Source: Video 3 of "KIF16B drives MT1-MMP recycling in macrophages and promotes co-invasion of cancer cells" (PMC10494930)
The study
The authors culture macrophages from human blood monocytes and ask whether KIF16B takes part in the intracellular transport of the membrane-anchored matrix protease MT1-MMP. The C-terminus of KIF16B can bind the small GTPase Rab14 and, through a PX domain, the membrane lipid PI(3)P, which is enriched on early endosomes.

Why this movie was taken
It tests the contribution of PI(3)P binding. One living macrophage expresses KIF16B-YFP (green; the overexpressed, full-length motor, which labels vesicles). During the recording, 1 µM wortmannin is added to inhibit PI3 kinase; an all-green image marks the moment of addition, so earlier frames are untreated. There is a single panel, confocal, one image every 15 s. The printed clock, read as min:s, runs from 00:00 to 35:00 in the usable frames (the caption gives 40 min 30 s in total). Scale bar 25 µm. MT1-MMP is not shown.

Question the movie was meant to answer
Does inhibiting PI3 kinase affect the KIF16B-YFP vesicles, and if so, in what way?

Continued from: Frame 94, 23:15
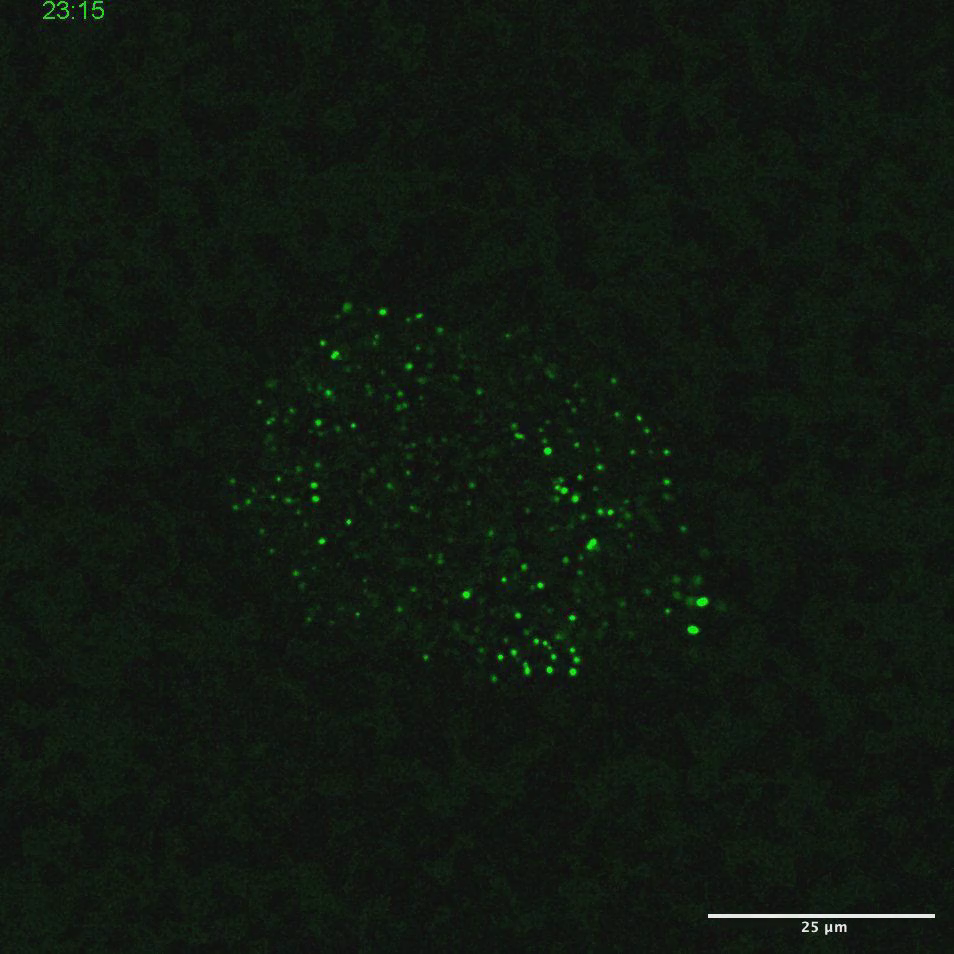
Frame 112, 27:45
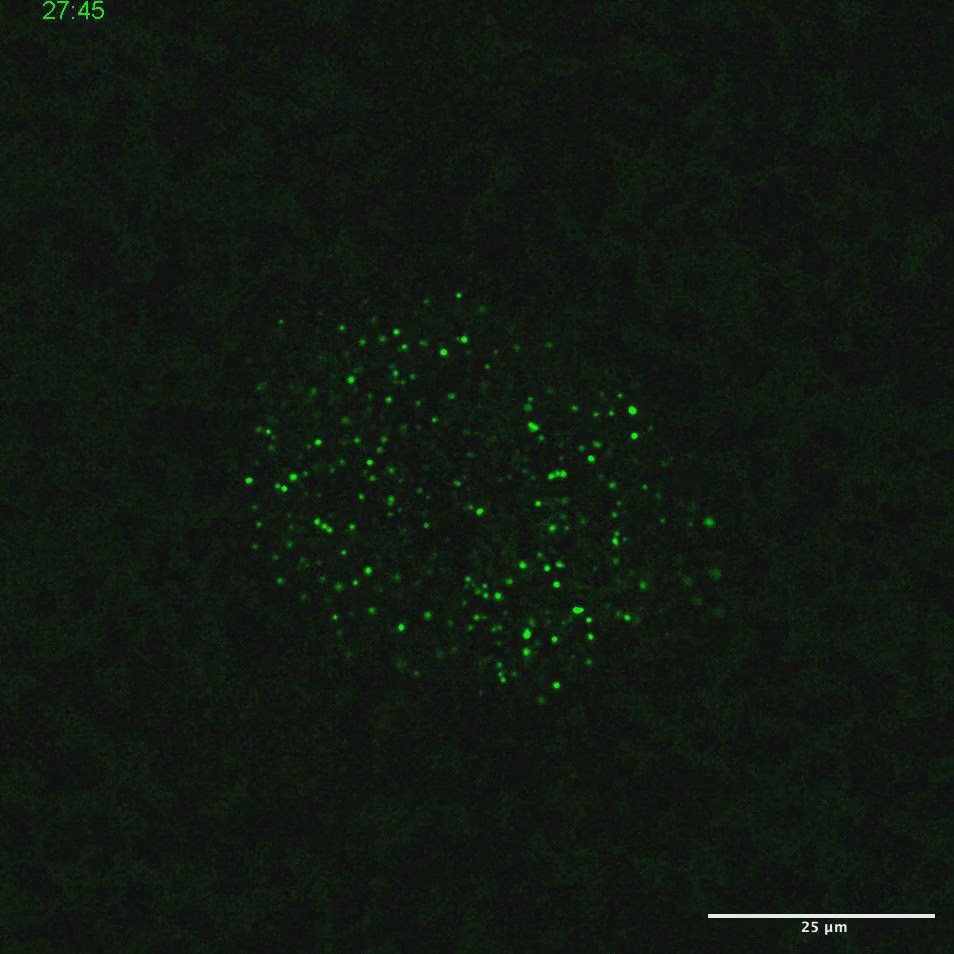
About seventeen minutes after wortmannin addition, the macrophage still holds KIF16B-YFP on many sharp, mobile vesicles, so its loss is partial and has levelled off. Puncta number about 240 at 27:45, little changed since 20:00 and still close to half of the count at 11:00. A few more medium-bright ones are present in the broad half, but not a recovery, and bright vesicles remain near 50 against about 80 just after addition. Residual PI(3)P, Rab14 or other contacts could be retaining the motor on the survivors, but this recording cannot tell them apart. Cytosolic haze has not visibly risen.

The large tip bodies stay bright through 25:30, when one looks two-lobed, favouring apposed vesicles over a single swollen endosome. From 26:15 they dim or disappear, leaving mainly soft-edged spots. The process may be lifting out of focus, although inward transport or motor release is possible. Elsewhere, bright carriers gather in the lower cell body and regroup between frames, and vesicles change places between frames about as often as before treatment, so transport persists. The vesicle-bearing area no longer shrinks, so the retraction has stopped.

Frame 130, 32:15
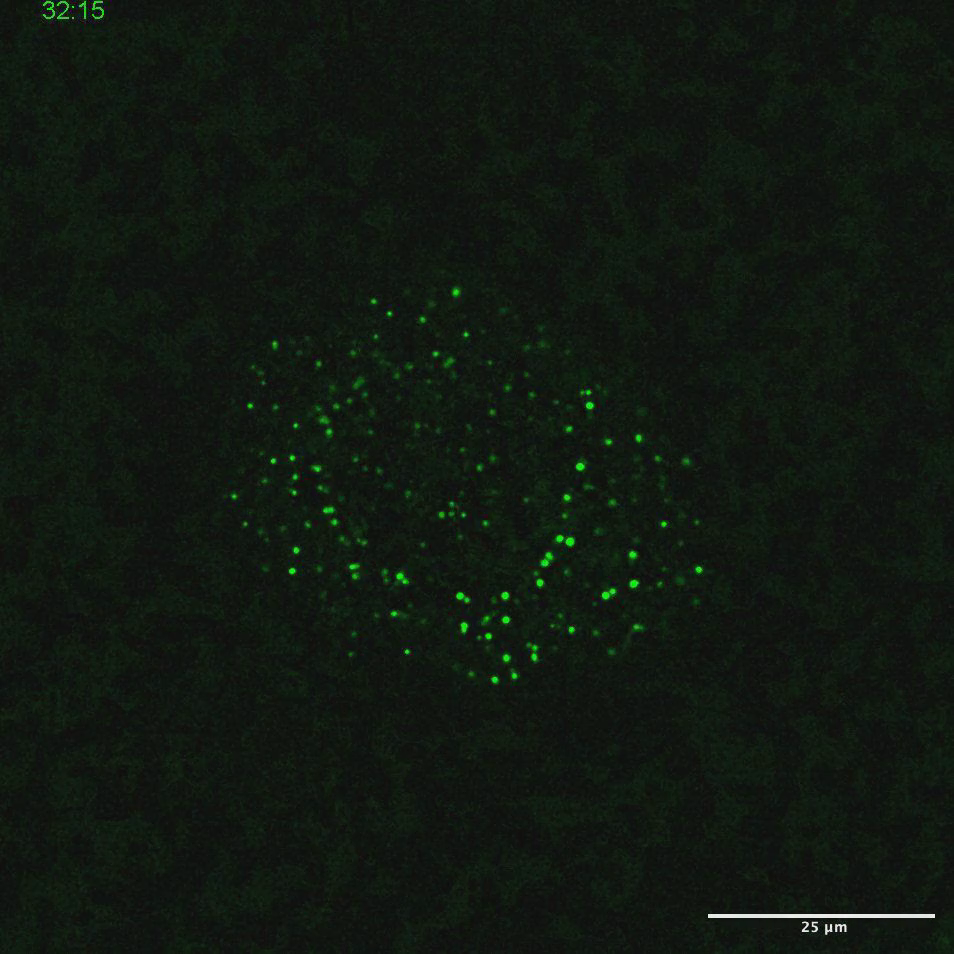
About twenty-one minutes after wortmannin addition, the macrophage still holds KIF16B-YFP on sharp, mobile vesicles, so the loss stays partial and stable. Puncta remain at roughly half their number at 11:00, and bright, rounded carriers in the pointed half and lower body even increase slightly, from about 50 to 60, without a visible rise in cytosolic haze. Bleaching alone would not allow that. Dimmer puncta look sparser centrally again; the vesicles do not show obvious swelling into hollow vacuoles.

Traffic along the vesicle-poor interior also survives. Bright vesicles line its border from 28:30, rearrange, and by 32:15 form a curved chain roughly 20 µm long, suggesting that the tracks still work. In the lower body, a touching group persists from 27:45 to 30:45, drifts about 3 µm toward the tip, then gives way to separate puncta by 31:30, favouring prolonged tethering over fusion.

At the broad end, the outermost vesicles now reach 1 to 2 µm farther out, while the area they occupy stays about the same, so there is no renewed retraction. Sharp puncta near the pointed end support focus as part of the earlier blur.

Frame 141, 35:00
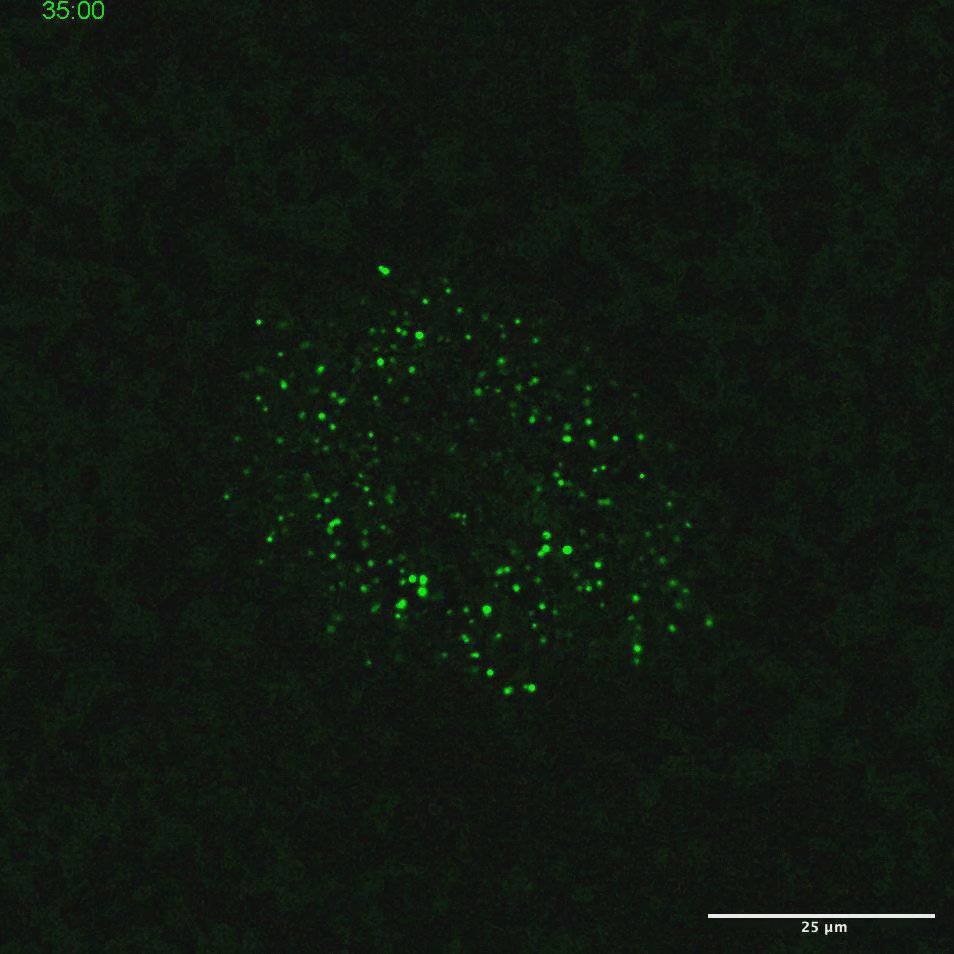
About twenty-four minutes after wortmannin addition, the macrophage still carries KIF16B-YFP on about 240 sharp vesicles, roughly half the number at 11:00, so the loss is lasting but incomplete. Medium-bright puncta in the broad half recover somewhat, to about 80 against 130 before the drug. The cell centre now holds about half the vesicle density of the ring around it and hardly any bright ones. In neurons, a KIF16B tail without its PX domain fails to bind vesicles (PMC8353518), so residual PI(3)P could hold the remaining motor here; Rab14 is another possibility. Cytosolic haze has not visibly risen, and no PI(3)P probe confirms how far the lipid fell.

Long-range movement persists as well. A bright carrier on the upper margin barely moves until 33:45, then travels about 8 µm along and slightly beyond the margin, more than 4 µm of it in the single step from 34:30 to 34:45, or about 0.3 µm/s. It looks two-lobed at 35:00, either a pair or one vesicle caught moving.

In the lower body, carriers bunch by 33:30, form a compact clump by 34:00 and open into distinct bodies by 35:00, so tethering still reverses. Peripheral vesicles hold their positions or lie slightly farther out, arguing against continuing retraction.

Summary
In this macrophage, KIF16B-YFP rides mainly on small vesicles with little visible cytosolic pool. From 00:00 to 10:00, untreated, about 400 to 430 puncta spread to the margins; each 15 s roughly 40% stay in place and the rest move on. Vesicles cluster and separate repeatedly, and gather along recurring routes (03:45, 06:30, 10:00) that are probably microtubule bundles. Bright puncta fall from about 120 to 70 before any drug, probably through bleaching or focal depth, and the vesicle-bearing area shrinks by nearly a tenth. Wortmannin is added at 10:15 to 10:45.

At 11:00 to 12:00 about 440 puncta are present. They fall to about 390 by 13:15, 300 by 15:45 and 225 by 20:00, then stay near 230 to 240 to 35:00. The area they occupy shrinks by about a quarter by 20:00, and their density by about a third. Remaining vesicles stay sharp and change places as often as before, one travelling about 8 µm after 33:45.

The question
The movie answers partly. After wortmannin, KIF16B-YFP vesicles fall to about half, beginning two to three minutes after addition and levelling off by about ten, faint ones most strongly; the rest persist and keep moving. Their total signal also falls by nearly half, so fusion alone does not explain it. Uniform bleaching would have dimmed the bright puncta too, and puncta do not broaden as in general defocus. The timing therefore favours a drug effect and fits PI(3)P supporting motor attachment, with Rab14 or residual lipid perhaps holding the remainder. In neurons the PX domain is needed for the KIF16B tail to bind vesicles (PMC8353518). However, motor freed into the same plane should have at least doubled the cytosolic haze, which does not visibly rise, so detachment itself is not shown. Cell rounding could carry vesicles out of the plane, bleaching must contribute (in the companion movie of the untreated full-length motor, puncta fade by about a third over 35 images), and there is no vehicle control, PI(3)P probe or independent vesicle marker.

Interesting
1. The cell centre thins most. Between 11:00 and 35:00 its vesicle density falls by more than half, while the ring around it loses about a fifth, and bright central vesicles almost vanish. Central endosomes may depend most on PI(3)P, or the focal plane may now cut through the nucleus as the cell rounds. The thinning is clear, its cause uncertain. Z-stacks with nuclear, EEA1 and PI(3)P markers, plus vehicle controls, would test it.

2. Vesicles repeatedly line up across the lower cell body, before treatment (06:30, 10:00) and after it (12:00). A lasting microtubule bundle could serve as a shared route. I am moderately sure, since the line recurs but tubulin is unlabelled. Tubulin co-imaging with faster frames, then nocodazole, would test it.

3. Bright vesicles often cluster for up to minutes and then separate, with or without drug (03:00 to 03:45; 27:45 to 31:30; 33:30 to 35:00). Reversible tethering or brief cargo exchange could explain this. I am fairly sure of the grouping, but not of individual identities or exchange. Super-resolution imaging with photoactivated cargo, and depletion of tethers such as EEA1, would test it.

